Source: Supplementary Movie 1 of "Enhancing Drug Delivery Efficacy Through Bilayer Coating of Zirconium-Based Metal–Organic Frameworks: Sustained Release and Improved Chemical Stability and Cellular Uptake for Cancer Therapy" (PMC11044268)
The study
The authors coat the MOF NU-901 with two layers, the soybean phospholipid mixture asolectin and then the surfactant Pluronic F-127 (NU-901-A-F). They test its stability, release of the drug pemetrexed, and interaction with two human thoracic cancer models, A549 lung cancer cells and 3T primary mesothelioma cells.

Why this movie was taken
To look at coated particles and lysosomes in living cells at finer resolution than confocal imaging. The caption says A549 cells; both movies carry that caption although the text mentions both cell types, so the cell type is not fully certain. Cells were transfected with LAMP1-HaloTag, a lysosome marker labelled with JF646 ligand (magenta), and exposed to NU-901-A-F for 16 h, then washed. Green is the MOF's own fluorescence. Live lattice structured illumination microscopy (Zeiss Elyra7, 63x oil objective), both channels captured simultaneously. Single panel, a small cropped field, 100 frames. They are probably successive times, but this, the frame interval and the scale are not stated.

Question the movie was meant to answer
Where are the coated particles relative to the LAMP1-marked structures, and how do both behave over the recording?

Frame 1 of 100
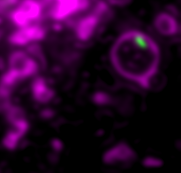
The cell has taken in a coated MOF particle and, by this first frame, apparently holds it inside a large late endosome or lysosome. LAMP1 is a heavily glycosylated protein of the late endosomal and lysosomal limiting membrane, so a hollow LAMP1 ring is an optical section through one such organelle, with a lumen that is dark apart from a few faint LAMP1 flecks. In other cells, endocytosed nanoparticles are typically passed from early endosomes to these acidic, hydrolase-filled compartments, which mature by fusing with one another and exchanging content. The recording tests whether the particle stays enclosed 16 h after exposure began, and how carrier and organelle move.

The only sharp MOF signal is a short, elongated body just inside the largest ring, close to its membrane; it could be one crystal or a small cluster. The membrane looks continuous around it, with no obvious rupture, though one section cannot exclude a small leak. A second MOF-channel signal, very weak and blurred, lies at the cut edge of the dense LAMP1 crowd, which is probably perinuclear. It may be another particle out of focus, or autofluorescence; brighter LAMP1 bodies beside it give none, so it is not LAMP1 bleed-through.

Across the lumen from the particle, LAMP1 is concentrated in a pointed extension, perhaps a budding tubule or a small lysosome docked there. The smaller ring and the compact bodies nearby show no detectable MOF, so loading is uneven. The loaded ring's unusual size might reflect fusion, swelling or LAMP1 overexpression; a still frame cannot distinguish these.

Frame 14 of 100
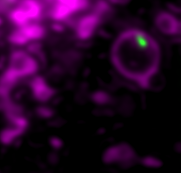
The organelle keeps its cargo: the MOF particle stays inside the LAMP1 ring, beside the same stretch of membrane, while the ring itself barely moves or changes size. The particle slips some 10-15 degrees round the rim at about frames 4 to 8, tilting a little more steeply, and is back near its starting place by frame 12. Such an excursion without net travel fits a body loosely held near the membrane, perhaps by adhesion or viscous contents, with thermal motion or small movements of the organelle jostling it. No new MOF signal appears outside the ring, and the weak blur in the dense crowd is unchanged.

The pointed LAMP1 extension also persists, with no bud released. It lies against a faint, small ring-like compartment, so a stable contact between two organelles now seems at least as likely as a budding tubule, but no fusion is visible.

Elsewhere, the lower end of the chain of LAMP1 compartments gradually creeps away from the loaded organelle, and a nearby small body elongates and tilts, perhaps pulled by microtubule motors. The slight dimming of LAMP1 probably reflects bleaching or focus rather than protein loss.

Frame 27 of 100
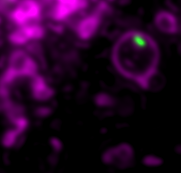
The loaded organelle still holds its cargo, but the MOF particle now slides a little along the inside of the membrane and rotates, mostly in one direction, ending closer to parallel with the ring's curve. This slow turn, while the ring barely changes, suggests a particle loosely confined at the membrane rather than rigidly anchored. Slow lumenal fluid movement or rolling of the whole organelle could also produce it. No sharp MOF signal appears elsewhere.

A faint LAMP1 fleck inside the lumen, opposite the particle, has been at nearly the same spot in most frames since the start and is clear again at frame 27. Its fixed position would suit internal membrane, such as a vesicle or fold held in place, though SIM reconstruction can create similar weak patterns. The pointed extension and its small neighbour stay together without fusing or separating.

Other LAMP1 compartments remodel more. The chain's lower end swings back toward the loaded organelle, so its earlier creep was not sustained transport. A compact body below the loaded organelle opens into an arched outline, through reshaping or a shift in focal plane.

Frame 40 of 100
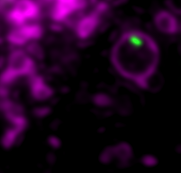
The MOF particle remains confined inside the LAMP1 organelle but is not fixed there. It first steepens and shifts slightly along the membrane, then between frames 36 and 38 moves back past its earlier position and settles at a shallower tilt. This reversal, larger than the ring's own slight displacement, favours restrained jostling over steady rolling of the organelle. The particle briefly looks broader and brighter, probably from turning or a change in focal depth rather than gain of material.

Near the particle, LAMP1 becomes more concentrated along one flank of the ring, perhaps because a small lysosome lies against it or the membrane folds; fusion is not shown. Several extra lumenal LAMP1 flecks come and go around frames 27 to 33, but the one opposite the particle keeps returning at the same spot, dim by frame 40. The brief ones are close to noise; the recurring one could be fixed internal membrane or a repeated reconstruction pattern.

The pointed extension and its neighbour stay paired. Below them, the arched compartment's cleft deepens and a nearby elongated body rounds up, so reshaping continues without visible MOF release.

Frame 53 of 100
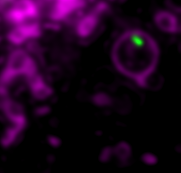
The LAMP1 organelle continues to hold the MOF particle at the same membrane region. The particle steepens again and slips a short way back along the rim, unevenly, reversing the shallow tilt it had settled into. This back-and-forth supports restrained jostling. The LAMP1-rich patch on the nearby flank fades into the rest of the rim, while the ring does not visibly enlarge. A small lysosome that touched and moved off, or a membrane fold that relaxed or left the focal plane, would explain this better than a lasting fusion.

In the lumen, the LAMP1 fleck opposite the particle is clear again at its usual spot until about frame 49 and weaker to 53, while a weak streak develops below the particle. Fixed internal membrane is possible, but the signal remains close to reconstruction noise.

The arched compartment below now looks almost like two bodies: its connecting bridge is thin from about frame 43, fills briefly near frame 52 and is narrow again at 53. This could be an approach to fission, or a bridge slipping in and out of focus. The pointed extension and its neighbour remain paired.

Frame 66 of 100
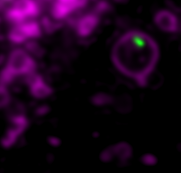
The MOF particle keeps rocking inside its LAMP1 organelle without leaving its patch of membrane. It flattens and slips back along the rim by frame 55, holds there to about frame 59, then steepens and slides the other way by frame 62, ending slightly beyond its starting point. The ring hardly moves, so the particle is moving relative to its membrane. Repeated reversals suggest a loose tether or a confining pocket, with thermal or lumenal motion doing the jostling.

The ring's section narrows slightly, by about 4% in diameter. From about frame 63 the particle also looks smaller and the weak MOF-channel blur in the dense crowd starts to fade, so a small change in focal depth probably contributes, though real shrinkage of the organelle is possible. No new MOF signal appears outside.

The arched compartment below regains a continuous LAMP1 bridge, looking almost like a closed ring at frame 62, so the earlier possible fission is not supported; the bridge probably thinned or left focus. In the chain of compartments, LAMP1 fades between the upper arch and the lower end, through separation or a change in depth. The pointed extension stays paired with its faint neighbour, without visible fusion. The long-lived lumenal fleck is gone from about frame 55; one at a new place at frame 66 is too brief to interpret.

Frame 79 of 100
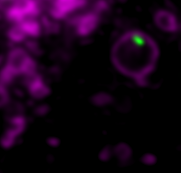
The LAMP1 organelle keeps the MOF particle against the same stretch of membrane, and the rocking continues with smaller excursions. The particle shifts slightly along the rim by frame 70, drifts back, and its tilt varies by only a few degrees. This weakens any idea that it is working loose. No new MOF signal appears elsewhere; the weak blur in the dense crowd fades further, as an out-of-focus source would if depth changed or it bleached.

The rim beside the pointed LAMP1 extension becomes slightly indented, so the extension stands out more as a narrow-necked projection, but nothing detaches. Its faint neighbour shrinks to a lower arc, probably leaving focus or bleaching; fusion is not shown. The lumenal fleck I called too brief at frame 66 actually persists to about frame 70 before fading, so an internal vesicle is somewhat more plausible, though still unproven.

The lower arched compartment again separates into two bodies by frame 79. Because its bridge returned before, this need not be fission. Above it, a tiny LAMP1 vesicle creeps away from the dense LAMP1 crowd while dimming, perhaps by slow transport or diffusion.

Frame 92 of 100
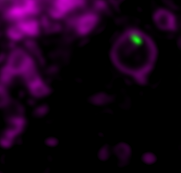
The LAMP1 organelle still retains the MOF particle, while its outline changes more than its contents do. The narrow neck at the pointed extension broadens, most clearly from frame 85, so the projection again merges with the rim through a wide, triangular base. The indentation I described was therefore reversible, which argues against progressive pinching off. The ring also narrows by a further 3% or so in diameter, mostly by frame 85, and becomes slightly more angular, tapering toward the particle and the extension. A flexible membrane losing a little volume or pulled at attachment sites could do this, although a small focal change could too. The faint neighbour is almost lost, with no fusion visible.

The particle tilts more steeply around frames 81 and 85 to 86, then alternates shallower and steeper. Part of its slight final displacement is shared by the ring, leaving only a few degrees of travel along the membrane. A lumenal LAMP1 fleck returns from about frame 83 to 90 near where one was seen at frames 66 to 70, so an internal vesicle passing through the section stays possible. No new MOF signal appears elsewhere.

The two lower bodies remain mostly separate, making fission somewhat more plausible, but an out-of-focus bridge cannot be excluded.

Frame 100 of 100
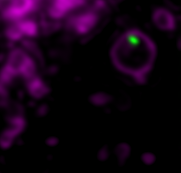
The LAMP1 organelle holds its MOF particle to the end. The particle slips some 10 degrees further along the rim, a little by frame 94 and mostly after frame 96, when the ring shifts slightly the other way, so this is again motion relative to the membrane. It lies shallower around frames 94 to 96, then steepens and looks more compact, probably because it turns out of the section; this alone does not indicate dissolution. No new MOF signal appears elsewhere; only a trace of the blur in the dense crowd remains.

The pointed LAMP1 extension keeps its broad base and releases nothing. Its neighbour survives only as a very faint lower arc, weaker still by frame 100; bleaching or focal drift explains this as well as any loss, and fusion is not shown. The two lower bodies stay separate and one tapers, so fission remains possible.

Across the recording, the particle rocks within one region of a flexible, intact-looking LAMP1 compartment whose section ends about 8-9% narrower than it began, without visible escape or transfer. That supports lysosomal retention in this single organelle, but MOF fluorescence cannot report whether the coating persists or drug has leaked out.

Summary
The cell holds a MOF particle inside a large LAMP1-lined late endosome or lysosome, probably reached by endocytosis and endosomal maturation, though uptake happened before filming. From frame 1 to 100 the limiting membrane stays a closed ring in this section, and the particle stays inside, close to one region of the rim. It rocks and slides with reversals, clearest around frames 4–12, 36–38 and 55–62. Comparing the first and last frames, it has also shifted modestly along the rim, by roughly 20 degrees, beyond the ring's own small displacement. The ring's section narrows by about 8–9% in diameter, mainly after frame 50, and becomes slightly angular late on; this could be real shrinkage or a shift in focal depth. Its pointed LAMP1 extension narrows at the base by frame 79 and broadens from about frame 85, releasing nothing. Nearby, an arched compartment opens by frame 27, looks almost like two bodies at 53, reconnects by 62 and is separate again from 79 to 100. LAMP1 dims by about half across the field, probably through bleaching, while the particle's MOF signal persists, somewhat smaller after about frame 63. Without a frame interval, no speeds can be given.

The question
The only sharp MOF signal lies inside a LAMP1-positive organelle, beside its membrane, throughout (frames 1, 27, 53, 79 and 100). The particle moves locally along the rim; the organelle drifts little and flexes. No escape, transfer or fusion is visible. The separate LAMP1 compartments nearby show no detectable MOF, but a weak, blurred MOF-channel signal lies at the cut edge of the dense LAMP1 crowd and fades, mostly after frame 62; it may be another particle out of focus, or autofluorescence. The movie answers clearly for the sharp particle in this plane, but only partly for the cells in general: it shows one clearly loaded organelle in a small field. It cannot exclude small leaks, or place the blurred signal inside or outside a compartment. It does not report uptake route, coating integrity, acidity or drug release.

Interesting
First, the particle stays near one patch of membrane despite a spacious lumen. It may be loosely tethered, perhaps through its coating or by phosphate binding to zirconium, as used to attach DNA to zirconium MOFs [PMC13383184], or simply confined outside this section. Confinement is fairly certain, the cause is not. Three-dimensional tracking of bare, coated and inert particles would test it.

Second, the loaded organelle is the largest clear ring here, but cargo need not be the cause. In the paper's second movie, LAMP1 rings without visible MOF are about as large as the loaded compartment. Lysosome size depends on the balance of fusion and fission [PMC8610251], and LAMP1 overexpression might also matter. Confidence is low with so few examples. Compare organelle sizes with and without particles, using endogenous LAMP1, pH probes and galectin-3 as a damage reporter.

Third, the LAMP1-rich extension persists beside a faint neighbour and its base narrows reversibly. It could be a contact site, stalled tubule or partial fusion. A similar bright knob sits on a MOF-free ring in the second movie, so it is probably not specific to cargo. Its persistence is fairly certain, its identity is not, and focus could explain some changes. Volumetric imaging with lumenal dextran and endoplasmic reticulum markers, followed by correlative electron microscopy, would distinguish these.

